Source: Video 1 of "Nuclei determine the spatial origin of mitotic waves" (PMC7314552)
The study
The authors load cell-free cycling extract from Xenopus laevis eggs, which can alternate between interphase and mitosis in vitro, into thin Teflon tubes. They film it by time-lapse microscopy to study how the cell cycle is coordinated in space, and vary nuclear density, nuclear import and tube width.

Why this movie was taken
It compares extract with no added nuclei and extract with few added demembranated sperm nuclei (about 30 per µl), using a readout of cell cycle state that does not depend on nuclei. Tubes are about 200 µm wide. There are two pairs of strips: no nuclei (top pair) and about 30 nuclei/µl (bottom pair). In each pair, the upper strip is green fluorescent tubulin (HiLyte Fluor 488, microtubule reporter) and the lower is bright-field, used to locate nuclei. Each tube image is stitched from overlapping fields. Each pair has its own printed clock, starting at 0.00 min and ending at 940.94 min (top) and 926.19 min (bottom); the frame interval is not stated. Scale bars 200 µm.

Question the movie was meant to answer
How do the microtubule signal and bright-field appearance vary along the tube and over time in each condition?

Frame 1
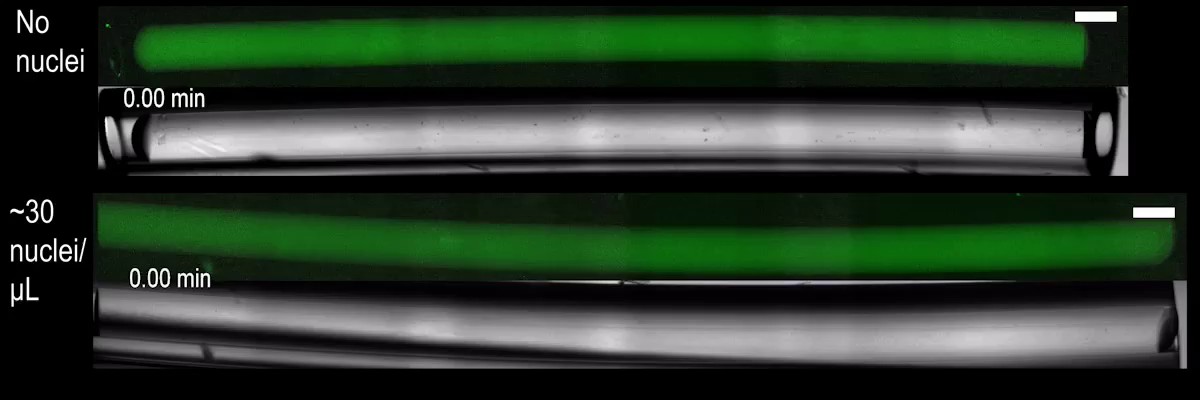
The tubes hold undivided frog egg cytoplasm, with ribosomes, membranes, mitochondria, tubulin and the proteins of the embryonic cell cycle oscillator. From other work, this extract makes cyclin B, which activates Cdk1. Positive feedback through Cdc25 and Wee1 makes mitotic entry switch-like, and Cdk1 then turns on APC/C, which destroys cyclin and returns the extract to interphase. Interphase cytoplasm supports long, stable microtubules, whereas mitotic Cdk1 activity makes them short and dynamic, so labelled tubulin can report cell cycle state even without a nucleus. Added sperm chromatin normally assembles nuclei that import and concentrate cell cycle regulators, and these can act as pacemakers from which mitotic waves spread. The comparison asks how cytoplasm coordinates its timing along the tube with no such centres, or with only a few.

At time zero the sperm-containing tube already holds one organised site: a faint, short, elongated tubulin focus, about a third of the way along, in otherwise even cytoplasm. Its shape would suit a spindle-like array on sperm chromatin, though DNA is not labelled. Elsewhere in both tubes no asters or bands are resolved, so most tubulin is probably unpolymerised or in microtubules too fine to see here. The broad brightness steps fall at the stitched fields and should not be read as cell cycle differences. Bright-field shows no identifiable nuclei. One frame cannot assign the cell cycle phase of the bulk cytoplasm.

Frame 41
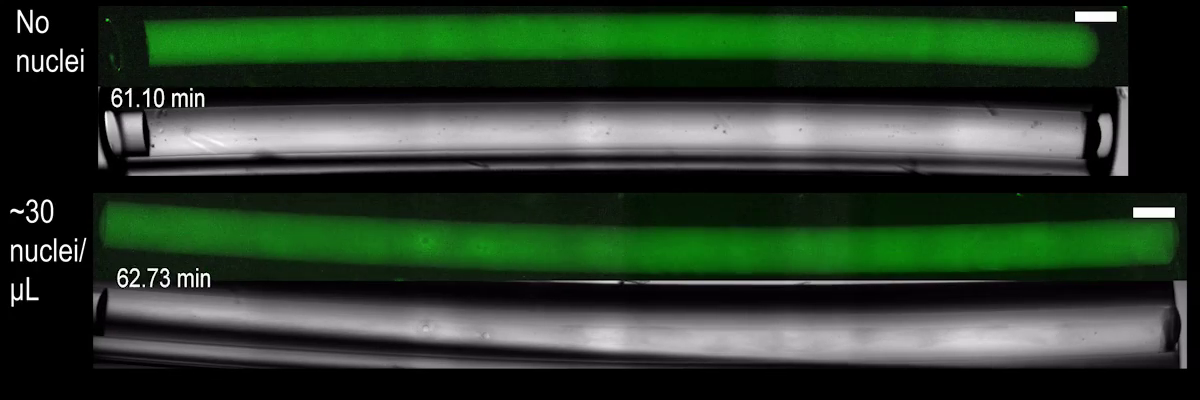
The single sperm site has divided twice, and its descendants are now interphase nuclei. The elongated tubulin focus of time zero becomes a pair of asters by 4 min, which grow to span the tube by 7 min with a dark gap where they meet, as expected when Cdk1 falls at mitotic exit. Their pattern fades by about 15-18 min, compact foci return at 30 min, and paired asters grow again from 33 min, probably a second mitosis. By about 50-63 min two bodies roughly 280 µm apart show tubulin halos around darker centres, and bright-field shows matching bodies. Tubulin is normally kept out of an intact nucleus, while centrosomes gather microtubules around it, so chromatin has probably decondensed, gained an envelope and swollen by import. A tube this size should hold roughly five nuclei at this density, yet only this one site organises microtubules clearly.

Cytoplasm far from the site also shows faint tubulin patches at about 33 min, so mitotic exit may be nearly synchronous along the tube at this stage, without an outward front. The nucleus-free tube stays nearly even apart from faint, brief banding, and its column slides slightly.

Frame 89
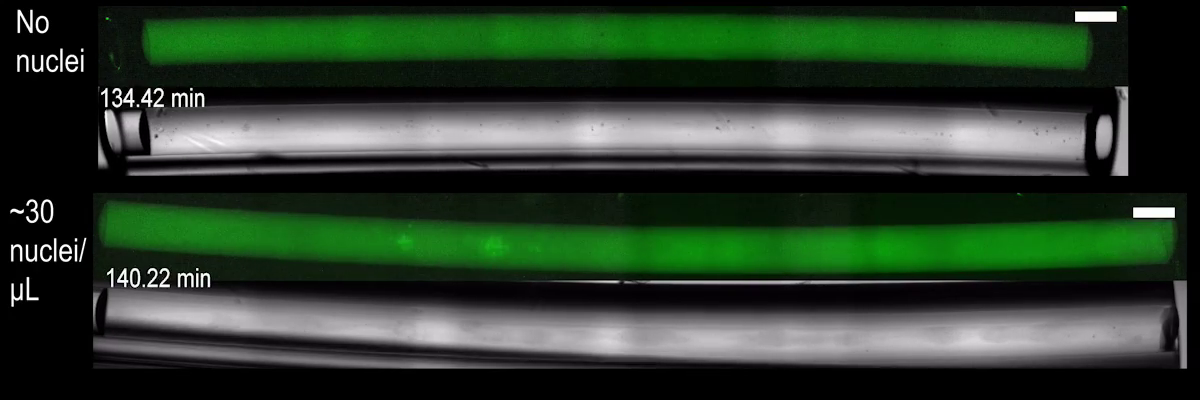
The sperm-containing tube is now cycling around its nuclei, and two further mitoses fit the frames. At about 89 min one nucleus has disappeared from bright-field and its tubulin halo has collapsed to a compact focus, as expected if Cdk1 broke down the envelope and a spindle formed. Its neighbour still has a dark, tubulin-excluding centre and forms its own focus at 92 min, so the two are out of step by a few minutes.

From 96 to 103 min tubulin spreads into broad patches at both sites. This fits large interphase asters growing once APC/C destroys cyclin and Cdk1 falls; the dark gap between them may be where they meet. Patches also appear at 100-103 min more than 1 mm from the nuclei, so distant cytoplasm still leaves mitosis within about 10 min of the nuclear sites. Nuclei are faintly visible again by 114-125 min, then lost by about 140 min as tubulin gathers into tight clusters, about 45-50 min after the previous mitosis. Several foci per cluster suggest nuclei or centrosomes have multiplied.

The nucleus-free tube is smooth at 85 and 122 min but banded over 2-3 mm at 97 and 134 min. Brief microtubule assembly at mitotic exit could explain this, though it is seen only every 12 min.

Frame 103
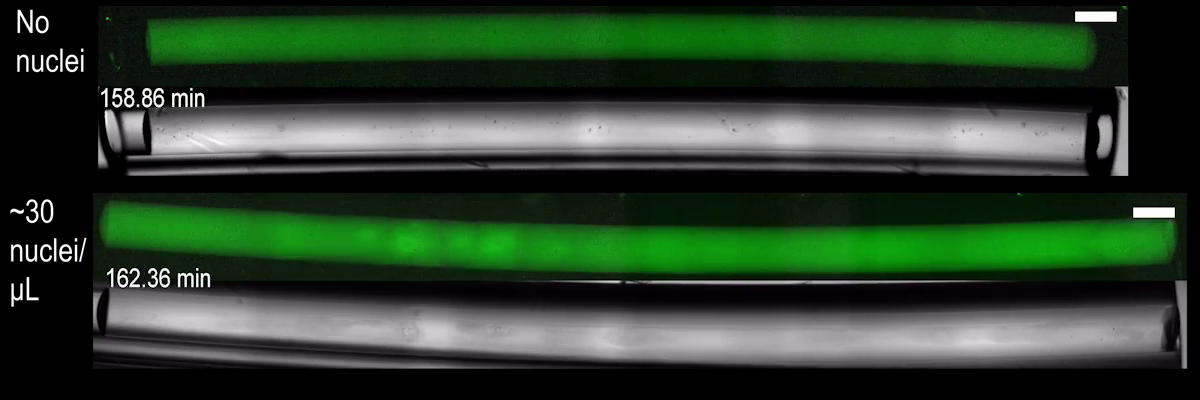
The sperm-containing tube leaves another mitosis and re-enters interphase, and exit now spreads outward from the nuclei as a front. The tight tubulin clusters open into groups of several foci by 144 min, and by 148 min they fill the tube's width as patches with dark gaps, as expected when falling Cdk1 lets centrosomes grow large asters. From 148 to 162 min a bright tubulin margin, preceded by a darker rim, moves away from the nuclear region on both sides at roughly 35-40 µm/min. Loss of microtubules just ahead of regrowth would suit a mitotic wave followed by aster growth. In other extracts mitotic fronts travel at about 54 µm/min and the microtubule regrowth behind them at about 32 µm/min (PMC7755385), so much of this margin's speed may be aster expansion. Similar patches appeared near 100 min, so the cycle lasts roughly 45-50 min, but distant cytoplasm now lags behind the nuclei instead of keeping step.

By 162 min tubulin near the centre is concentrated again in fewer, rounder bodies, probably around re-forming nuclei, though bright-field does not resolve them clearly.

The nucleus-free tube is nearly even at 146 and 159 min, after its banding at 134 min.

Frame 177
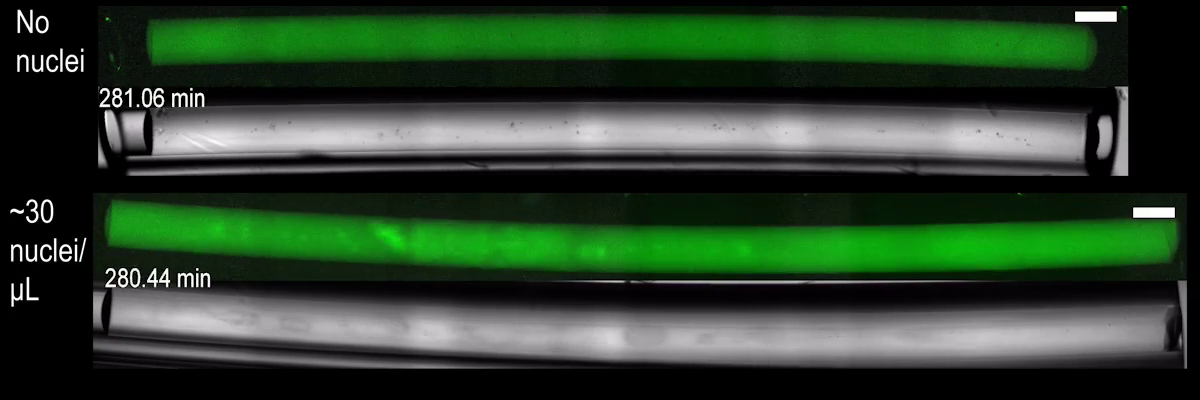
The sperm-containing tube goes through three more mitoses, and each now sends a front away from the nuclear sites. Tubulin condenses at the two central sites from about 177, 221 and 266 min, giving a steady cycle of about 45 min. After each, loss of the interphase pattern and then regrowing patches appear progressively farther out, at about 30-40 µm/min on either side. In the 221 min cycle the change reaches cytoplasm 1.2 mm from its source about 30 min later. Constant-speed spread from the earliest site is what a Cdk1 trigger wave started by nuclei would produce, although a phase gradient between independent clocks could look similar. Nuclei visible in bright-field at 221 and 262 min vanish as their sites condense, which supports envelope breakdown.

Tubulin foci now span about 2.6 mm, against roughly 0.6 mm at 162 min. Chromosome and centrosome duplication, with asters pulling the products apart, probably explains this spread, which is far slower than the fronts that cross it.

The nucleus-free tube is banded over much of its length at 171, 219 and 256 min and nearly smooth at 159, 207 and 244 min. These bursts, 37-49 min apart, suggest that cytoplasm without nuclei cycles too, almost in step along its length, but 12 min sampling limits the period.

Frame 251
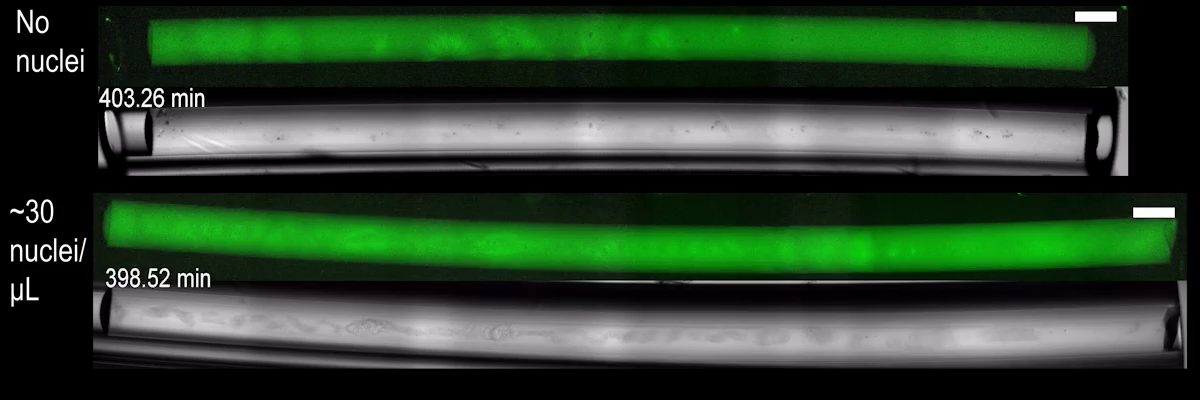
Mitotic waves now cross most of the sperm-containing tube from its nuclear sites. Tubulin condenses at one central site at about 306 min and again at 354-361 min, with its neighbour a few minutes behind, a cycle of about 48 min. From there a band that has lost its interphase pattern moves toward both ends at about 45-65 µm/min, and irregular patches grow back behind it. The second front reaches the nearer end by about 385 min and lies 2 mm out on the other side at 395-400 min. The broad patches at the margins at 299, 339 and 399 min are therefore asters regrowing behind a passing front. Bright-field nuclei disappear and return in the same outward order, so tubulin redistribution alone cannot explain the fronts. This speed is near the 54 ± 13 µm/min reported for mitotic waves leaving nuclei (PMC7755385), and a Cdk1 trigger wave is the likely cause. Organising centres now span roughly 3.5 mm.

The nucleus-free cytoplasm forms patches at 354 min, weaker by 379 min, then many irregular patches over about 2.5 mm at 403 min, with no nuclei in bright-field. Extract without centrosomes can build asters (PMC12516129), and the 49 min spacing continues the earlier bursts, so cytoplasmic cycling is the likely cause.

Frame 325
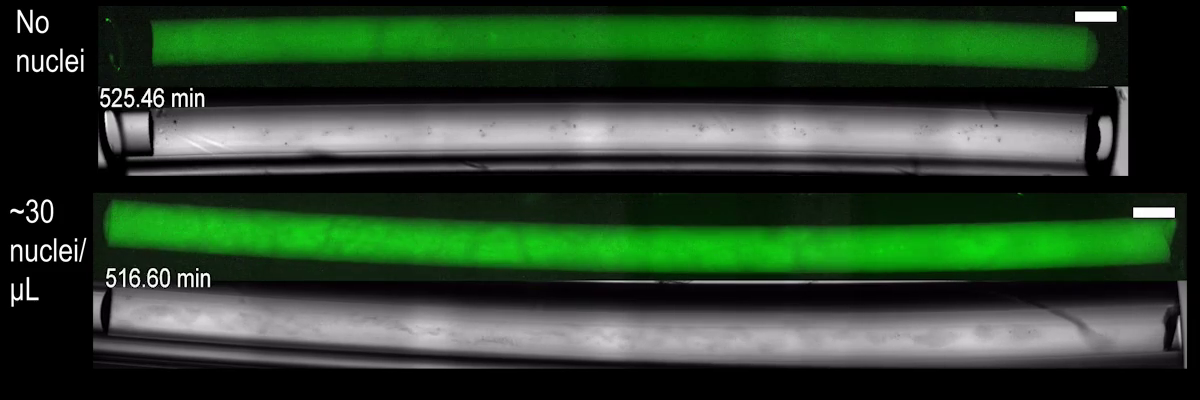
Two successive mitotic waves sweep the sperm-containing tube, and the cycle slows. One starts at the central nuclear sites at about 413 min, where tubulin condenses into two bright bodies by 424 min. Its front reaches the nearer end at about 445 min and keeps moving toward the far end at about 45 µm/min, arriving near 480 min. By then the central sites enter mitosis again, with bodies at 487-502 min, so the far end lags the source by a whole cycle. This explains why regions look out of phase: they are successive positions along travelling fronts. Bright-field nuclei visible at 457 and 480 min disappear as the front passes. By 517 min broad patches with dark gaps fill the inner half, as expected when Cdk1 falls and neighbouring asters meet, while the second front is still advancing through the other half. The interval of about 67 min, against 48 min before, is a real slowing, since no mitosis occurs between. Slower cyclin accumulation or less available energy could cause it.

The nucleus-free tube is banded at 415 min mainly in the half that was smooth at 403 min, so its halves may differ by up to about 12 min. Bands recur at 464-476 min and are weak at 525 min, so activity recurs with a slower and less tube-wide rhythm.

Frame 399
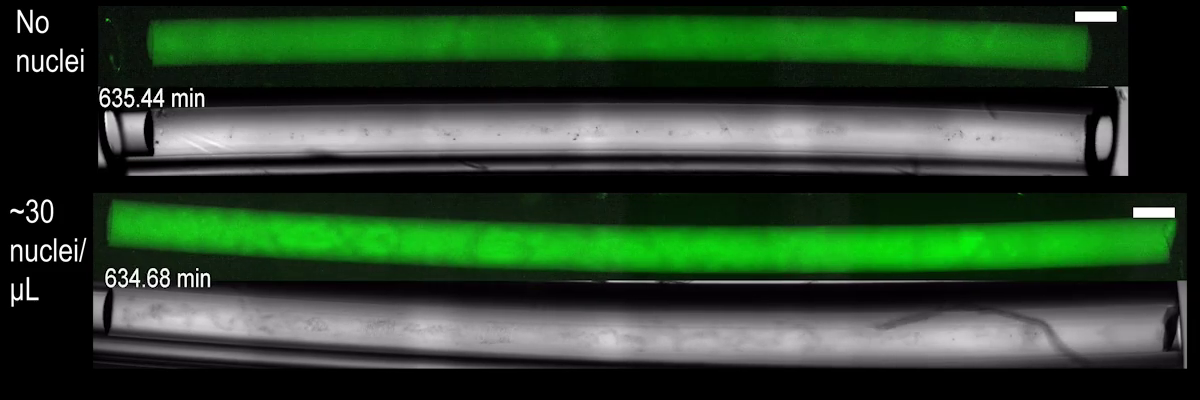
Another mitotic wave crosses the sperm-containing tube, and its cycle is now about 100 min long. The previous front reached the far end near 545-555 min, so the clear patches there up to 575 min are asters regrowing behind it. Meanwhile the two inner sites, about 600 µm apart, hold broad or lens-shaped tubulin patches. The new mitosis appears first in cytoplasm beside the outer of these sites, at about 577 min, and at the inner site at about 586 min; the two fronts meet between them near 594 min. Very bright bodies about 200 µm long form there by 590-598 min and disperse by about 610 min. They are much larger than a typical egg extract spindle, so each is probably a crowd of spindles or centrosomes, and their rapid loss argues against inert aggregates. The outgoing front then passes along the farther half at about 55 µm/min and nears its end at 635 min, with patches and dark gaps regrowing behind.

The central sites last condensed from about 480 min and no mitosis falls between, so the slowing is real. Earliest entry now lies nearer the tube end, so the leading site has probably shifted.

The nucleus-free tube shows irregular banding, strongest near 549, 574 and 611 min, without a clear common rhythm.

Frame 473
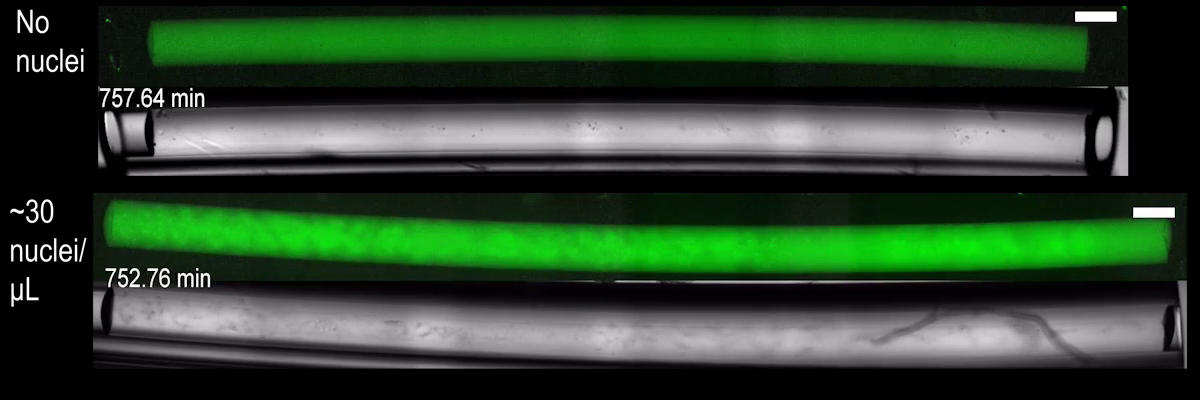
The sperm-containing tube completes a last full mitosis, this time as a wave that starts toward one tube end and runs the tube's length. Mitotic change appears at about 690 min along the first millimetre. It reaches the outer nuclear site by about 705 min and the site about 600 µm further inward by 717-720 min, then travels on at about 45 µm/min and has passed 3 mm along by 750 min. Each site condenses in turn into a very bright body, the first at 704-723 min and the second at 723-740 min, overlapping briefly as the front passes. By 753 min both have dispersed and many small tubulin patches fill that half, as expected when Cdk1 falls and asters regrow. The single straight front, at a mitotic wave's speed, makes two unrelated site clocks unlikely. The inner site last entered mitosis at about 586 min, so its cycle has lengthened to about 130 min. The leading region has moved from the original nuclei to the tube end, where many nuclei now lie. The opposite margin keeps clear patches at 653-694 min, ahead of the front.

The nucleus-free tube keeps shifting bands until about 708 min, then turns even between 720 and 733 min. Collapse of its microtubule order is as likely as another mitosis.

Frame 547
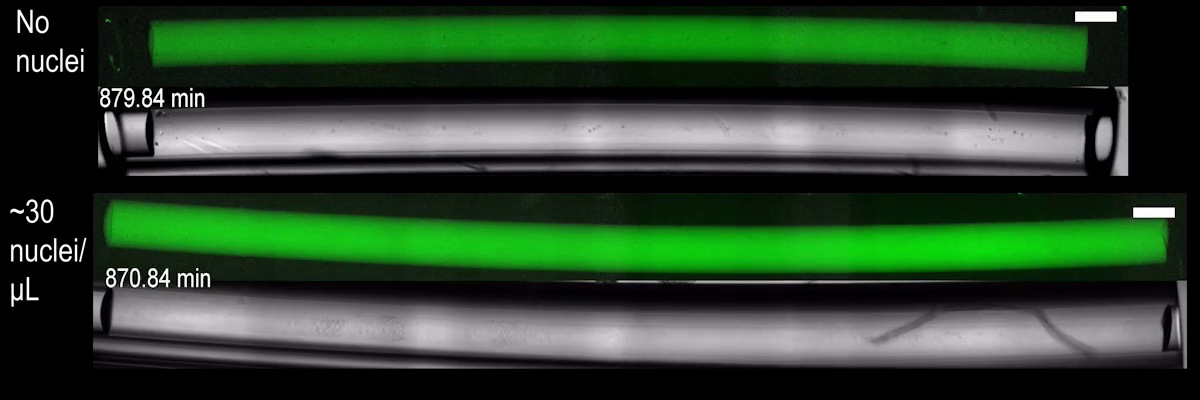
The sperm-containing tube loses its microtubule patches for good, and the loss spreads as a front. The last mitotic wave reaches the far region near 764 min and patches regrow there, but by 753-764 min tubulin has already evened out around the inner nuclear site. The smooth zone widens both ways: it reaches the nearer end at about 782 min and moves through the other half at about 30 µm/min, with the last patches fading at about 810-820 min some 1.2 mm from the far end. Bright-field mottling fades in the same order a few minutes later.

An ordinary mitosis is unlikely, because the loss follows the last mitotic front by only about 35 min near the inner site, while cycles already exceed 110 min, and no dense mitotic bodies or regrowth follow by 871 min. In other extracts, apoptotic waves of about 28 µm/min destroy the microtubule signal, whereas mitotic waves travel at about 60 µm/min (PMC11237086). A caspase-driven collapse would fit best, but no caspase or Cdk1 reporter is present. Mitotic arrest or local energy failure remain possible.

The nucleus-free tube has been even since about 720-733 min, so nuclei are not needed for the collapse, and its cycle state is now unreadable.

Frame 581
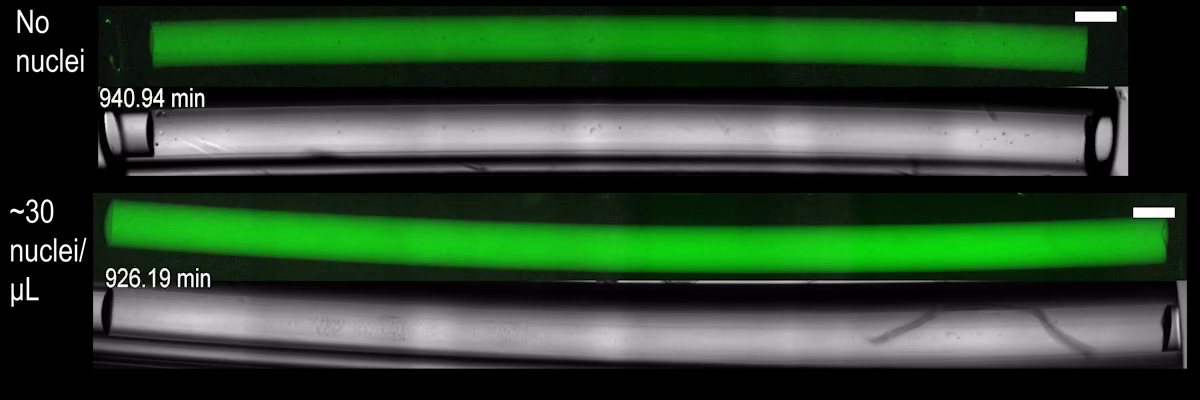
The microtubule cycle has probably stopped in the sperm-containing tube, because tubulin stays even from end to end and no asters, patches or compact bodies return by 926 min. More than 90 min have now passed since the last patches faded, far longer than any earlier smooth phase, so an ordinary slow mitosis is less likely than apoptosis, arrest or failing energy supply. A sustained mitotic state should gather tubulin into spindles around chromatin, and none are seen, which favours collapse, though neither Cdk1 nor caspase activity is measured.

A rough-textured body remains in bright-field at an old nuclear site, unchanged since 871 min. It could be clustered nuclei or their remnants without asters.

The nucleus-free tube has been even since about 720-733 min and is uninformative about its Cdk1 state. Across the movie, sperm-containing extract ran about a dozen mitotic cycles whose fronts came to start at its nuclear sites and cross the tube, at a period that grew from about 45 to beyond 100 min. Extract alone showed repeated bursts of microtubule banding, roughly 37-49 min apart up to 403 min and nearly in step along the tube, which later became less regular.

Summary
Egg extract alternates between interphase, when low Cdk1 activity permits large microtubule asters, and mitosis, when high Cdk1 shortens microtubules. Sperm supplies chromatin and centrioles, which anchor this cycle in space. In the sperm-containing tube, one spindle-like focus at time zero divided into two asters by 4 min, and its descendants formed nuclei by 63 min. At the central sites mitosis recurred at about 30, 89, 137, 177, 221, 266, 306, 354, 413, 480, 586 and 717 min, so the cycle lasted about 40-50 min and later lengthened to about 130 min. Distant cytoplasm first cycled nearly in step (33 and 100 min). From about 148 min each cycle spread outward as a front, later at about 40-60 µm/min across the tube. Organising centres spanned about 0.6 mm at 162 min and nearly the whole 5 mm tube by 517 min. A final front of microtubule loss spread from about 753 min and ended the pattern by about 820 min. The nucleus-free tube showed recurring bursts of microtubule banding, and stayed even after about 720-733 min.

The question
The movie answers this well for the tube with few nuclei. There, tubulin alternates between compact mitotic bodies and broad interphase patches, bright-field nuclei vanish and return in the same order, and fronts leave the nuclear sites and reach the far end up to one cycle later. This supports nuclei as pacemakers, as found elsewhere (PMC7755385), although the leading site later shifted toward one tube end. Without nuclei, bright-field shows none. Tubulin banding nevertheless recurs at 97, 134, 171, 219, 256, 354 and 403 min, with smooth frames between several of these, and spans 2-3 mm at once. Cytoplasm alone therefore probably cycles, nearly synchronously at first and less regularly after 403 min, with no resolved long-range front. Its 12 min sampling, against 3.7 min in the other tube, makes its period uncertain, and one tube per condition without a Cdk1 reporter limits the proof.

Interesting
1. The zone of organising centres lengthens by roughly 12 µm/min in total between 162 and 399 min, much slower than the fronts that cross it. Duplicated centrosomes and chromosomes may be pulled apart by asters each cycle; separating asters in extract move at up to 7 µm/min (PMC7759381). Confidence is moderate; labelling centrosomes and DNA, with dynein and actomyosin inhibited, would test it.

2. The leading site moves. Waves start at one central nuclear site until about 480 min, at two places by 577-586 min, and toward one tube end at 690 min. Nuclei accumulating there, or a boundary that speeds the clock, could take over as pacemaker. The shift is clear, its cause is not; varying nuclear number near the ends, with a Cdk1 reporter, would separate these.

3. Patterned microtubules finally vanish in a front moving at about 30 µm/min, too soon after the last mitosis to be an ordinary cycle. Apoptotic waves travel at about 28 µm/min and destroy microtubule signal (PMC11237086). Confidence is moderate; a caspase substrate and a caspase inhibitor would tell apoptosis from arrest or energy failure.

